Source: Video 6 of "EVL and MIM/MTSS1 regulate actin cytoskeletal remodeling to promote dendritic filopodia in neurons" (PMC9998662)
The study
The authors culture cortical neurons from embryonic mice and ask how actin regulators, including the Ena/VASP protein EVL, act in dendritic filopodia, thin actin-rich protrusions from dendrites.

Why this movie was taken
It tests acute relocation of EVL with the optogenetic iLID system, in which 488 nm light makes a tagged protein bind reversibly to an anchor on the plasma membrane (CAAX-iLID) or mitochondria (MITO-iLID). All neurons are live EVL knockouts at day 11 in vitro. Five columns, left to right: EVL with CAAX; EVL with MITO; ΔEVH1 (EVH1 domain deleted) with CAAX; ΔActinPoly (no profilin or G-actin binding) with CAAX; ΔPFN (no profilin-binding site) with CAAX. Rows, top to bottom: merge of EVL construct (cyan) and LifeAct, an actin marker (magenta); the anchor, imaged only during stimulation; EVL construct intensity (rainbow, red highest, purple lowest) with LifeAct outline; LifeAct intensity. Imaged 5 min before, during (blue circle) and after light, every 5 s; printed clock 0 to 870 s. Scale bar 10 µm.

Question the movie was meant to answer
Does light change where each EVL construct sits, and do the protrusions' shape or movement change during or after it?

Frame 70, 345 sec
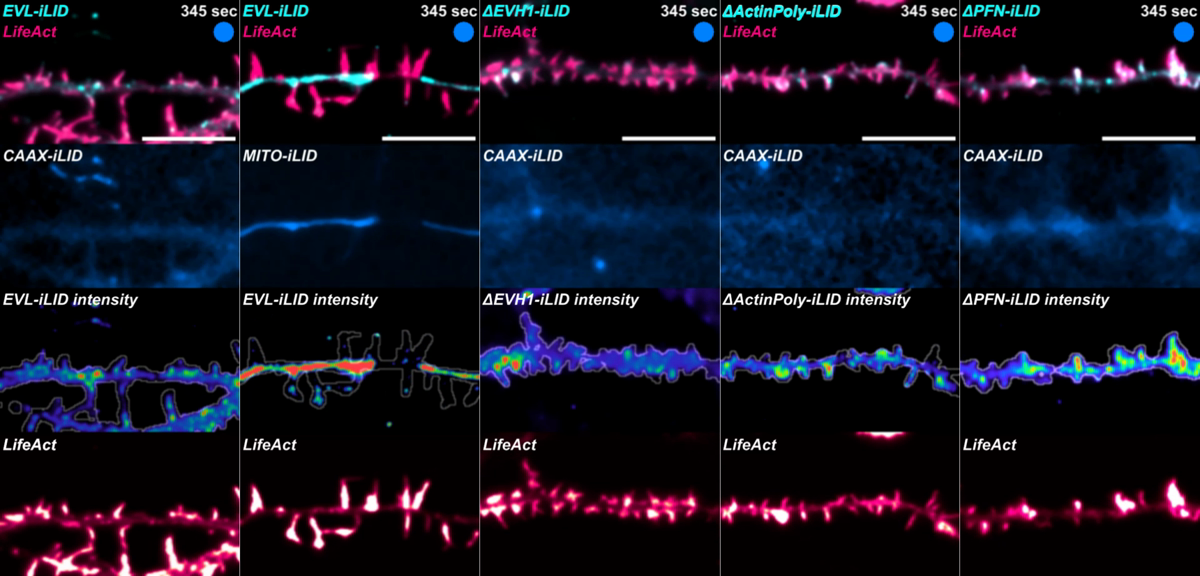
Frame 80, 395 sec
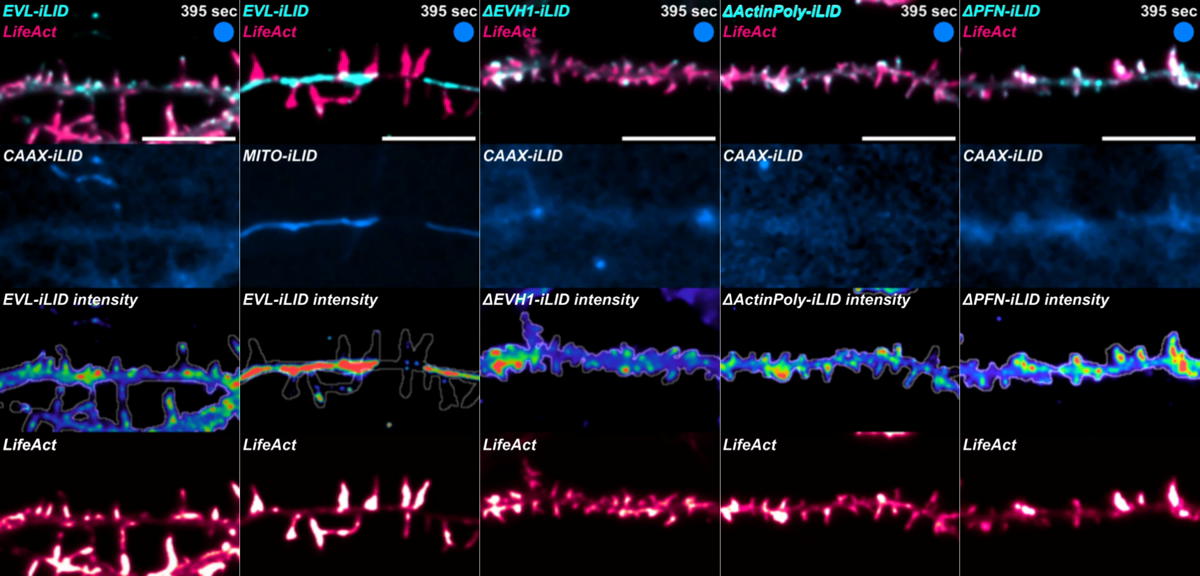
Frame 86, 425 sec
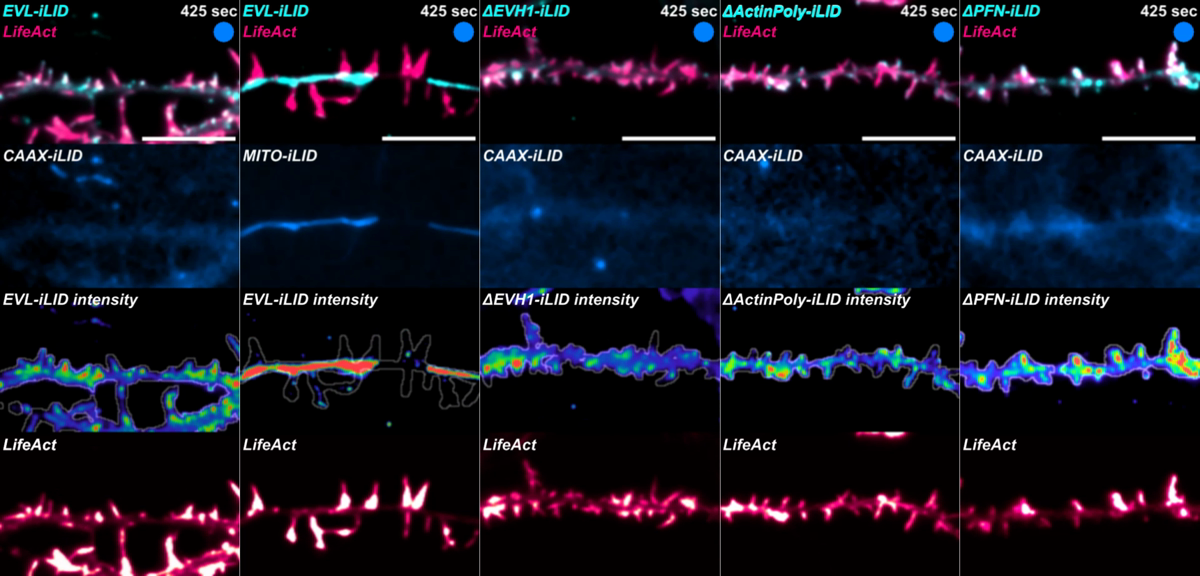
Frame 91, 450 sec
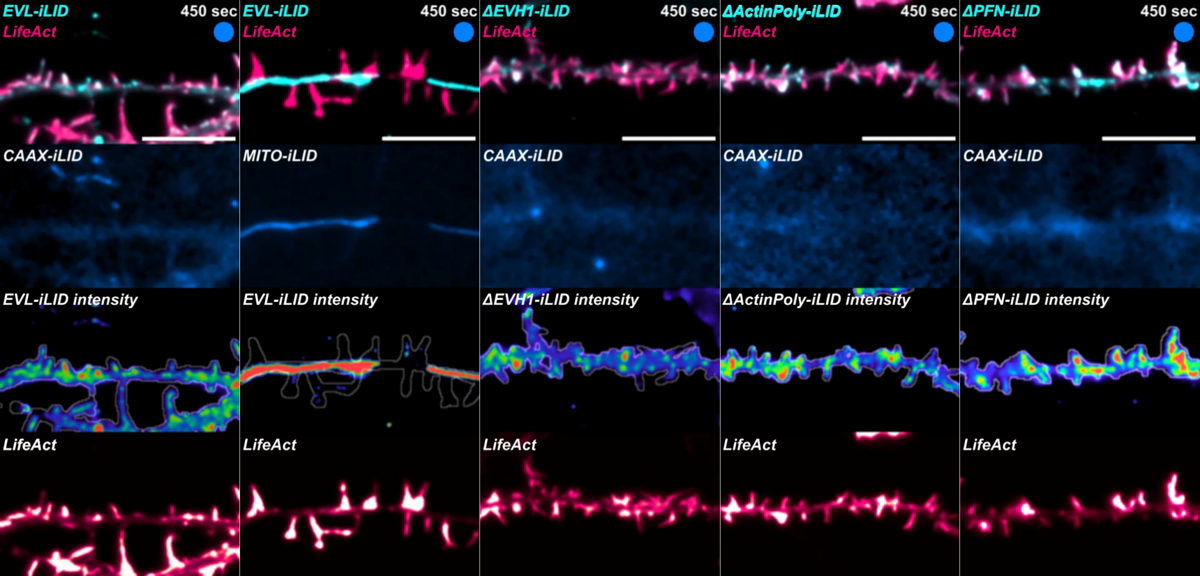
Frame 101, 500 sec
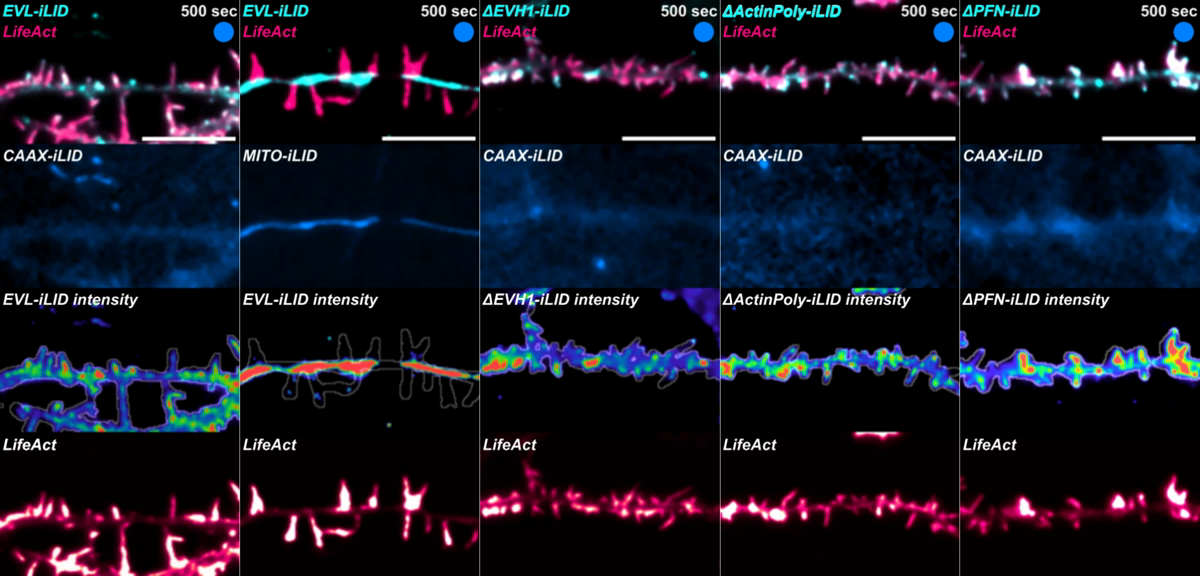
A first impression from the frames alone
Membrane-recruited EVL lacking its docking domain reversibly turns rounded protrusions into slender, mobile spikes. Frames show: rounded LifeAct knobs in the dark give way to thin, tapered, pivoting spikes from about 335 s, and by about 620-670 s, after light, the protrusions are mostly knob-like again. The notes report outline movement up by about half and back near baseline. Known: the EVH1 domain normally docks Ena/VASP to partners. Inference: membrane placement may replace docking. Without EVH1 partners to hold it, the protein may act faster or more dispersedly than wild type. The change is one of protrusion type (knob to spike) and not only of length, and it reverses within about 1-2 minutes, which makes it the strongest response in the movie. It is one neuron, so a state peculiar to that cell is not excluded.

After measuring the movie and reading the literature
Light briefly restores thin spikes on mutant dendrites
In the one filmed dendrite of this kind, pulling an EVL protein that lacks its docking domain onto the membrane with light made short-lived thin spikes grow among the stubby actin bumps and mostly shrink within about a minute after light, which the source paper already reports as a temporary rescue of movement and length.

This is one dendrite and one light cycle, and the movie has no inert recruited cargo, so the cause cannot be proved from it.

What is seen: the ΔEVH1 dendrite in the dark carries stubby, bright LifeAct knobs. From about 325-345 s, roughly half a minute after light starts, thin tapering spikes appear, swing and retract; most are gone about a minute after light, though one oblique spike is visible at 695 s. Of 46 stretches of dendrite edge, 4 show a sustained excursion beyond 0.76 µm in the dark, 14 in light and 1 after. New pieces per frame go from 0 to 1.3 and 2.0, then 0.2 and 0. Outline movement rises 1.9-fold and returns; the thin part of the mask doubles at the low threshold but changes little at the middle one. Drift, sharpness, saturation and brightness do not explain this.

Two parts of the wording fail. Knobs do not turn into spikes wholesale: their number is flat, median aspect rises only from 1.53 to 1.68, and 15 of 21 knob positions are still bright in late light, like 14 of 21 over a dark interval. Nor is it clearly the strongest response: wild-type EVL on the same anchor moves as much, by the same 1.9-fold, and even ΔPFN gains some thin protrusions. ΔEVH1 is merely the cleanest reversal.

The cause, membrane placement bypassing docking while actin assembly does the work, is inferred. It is favoured because the construct rises and falls with the spikes, ΔActinPoly in the same light shows no rise by three measures, and the paper's population data agree. Against it, one fixed-envelope count did rise in ΔActinPoly, though it kept rising after light. That losing EVH1 partners makes the mutant faster than wild type is untested; the larger fold in Fig. 6H is normalised to each protrusion's own pre-light speed.

The paper already says this. Its Results report tip enrichment and substantially increased motility that subsided after light; its Discussion says recruitment bypassed the EVH1 requirement and restored dynamics and length transiently. Fig. 6E shows this dendrite with arrowheads. Stubby knockout shape and inactive dark ΔEVH1 are also reported. What remains, knobs not lost beneath the spikes, rests on 1 dendrite. Videos 5 and 8 cannot repeat the test, and searches found no separate paper with this manipulation. Real, explained and published in the source: low interest.

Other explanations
1. Light alone or phototoxicity (about 4%). For: starts at light onset; no inert cargo. Against: ΔActinPoly shows no rise, MITO new pieces fall (1.81 to 0.85/0.50).
2. Focus, bleaching or display scaling (about 3%). For: mean LifeAct falls about 7%. Against: sharpness, drift and saturation nearly flat; new structures at discrete sites.
3. Change of protrusion type, each knob becoming a spike, instead of elongation (about 12%; concerns form, compatible with the main cause). For: thin fraction doubles, aspect rises slightly. Against: 14 of 46 sites only; blob number flat; 15 of 21 knob positions still bright. Identity of single knobs was not tracked.
4. State peculiar to this cell (about 4%). Against: Fig. 6H,I population data.
5. ΔEVH1 stronger than wild type because partner-free (about 20%, an add-on to the main cause). For: Fig. 6H median fold about 3 and 5, against about 1.8 and 1.4 for wild type, read off the plot. Against: each DF is normalised to its own pre-light speed; no mutant-versus-wild-type test drawn; equal outline ratio here; levels differ; high EVL-iLID is active even in the dark.

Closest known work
PMC9998662 (source; opened): same dendrite, same reversible gain of movement and length; what is left is only that knobs are not lost while spikes appear, in 1 dendrite. PMC8352590 (opened, passages): Dictyostelium, CAAX-targeting the myosin DdMyo7 to the membrane makes no filopodia without VASP; same theme of targeting versus VASP activity, different protein, cell, no light control. PMC7239657 (opened, one passage): Ena/VASP loss in lamellipodia; background on FPPPP partners and clustering. PMC11006392, PMC4165403 (search abstracts only, not opened): adaptor- or EVH1-dependent Ena/VASP recruitment. No second paper on light recruitment of EVH1-less Ena/VASP in seven searches, a limited search.

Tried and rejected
Fixed-envelope tip counts across columns: they drift up in MITO, ΔActinPoly and ΔPFN and stay up after light; replaced by a trailing-mask count. ΔPFN contrast as a negative control: dropped, since ΔPFN partly responds. Mid-threshold thin fraction: weak. Video 5 thinness: dark ΔEVH1 0.131, wild type 0.272, but knockout control 0.240, so it does not separate stubby from long and is not used as proof. Piece lengths: in the dark 2.18 x 0.39 µm from 0.23 pieces per frame, longer than in light (1.08 x 0.67 µm); mostly edge slivers by my reading, so no width or length claim is made from them. Video 8 as a repeat: wrong construct.

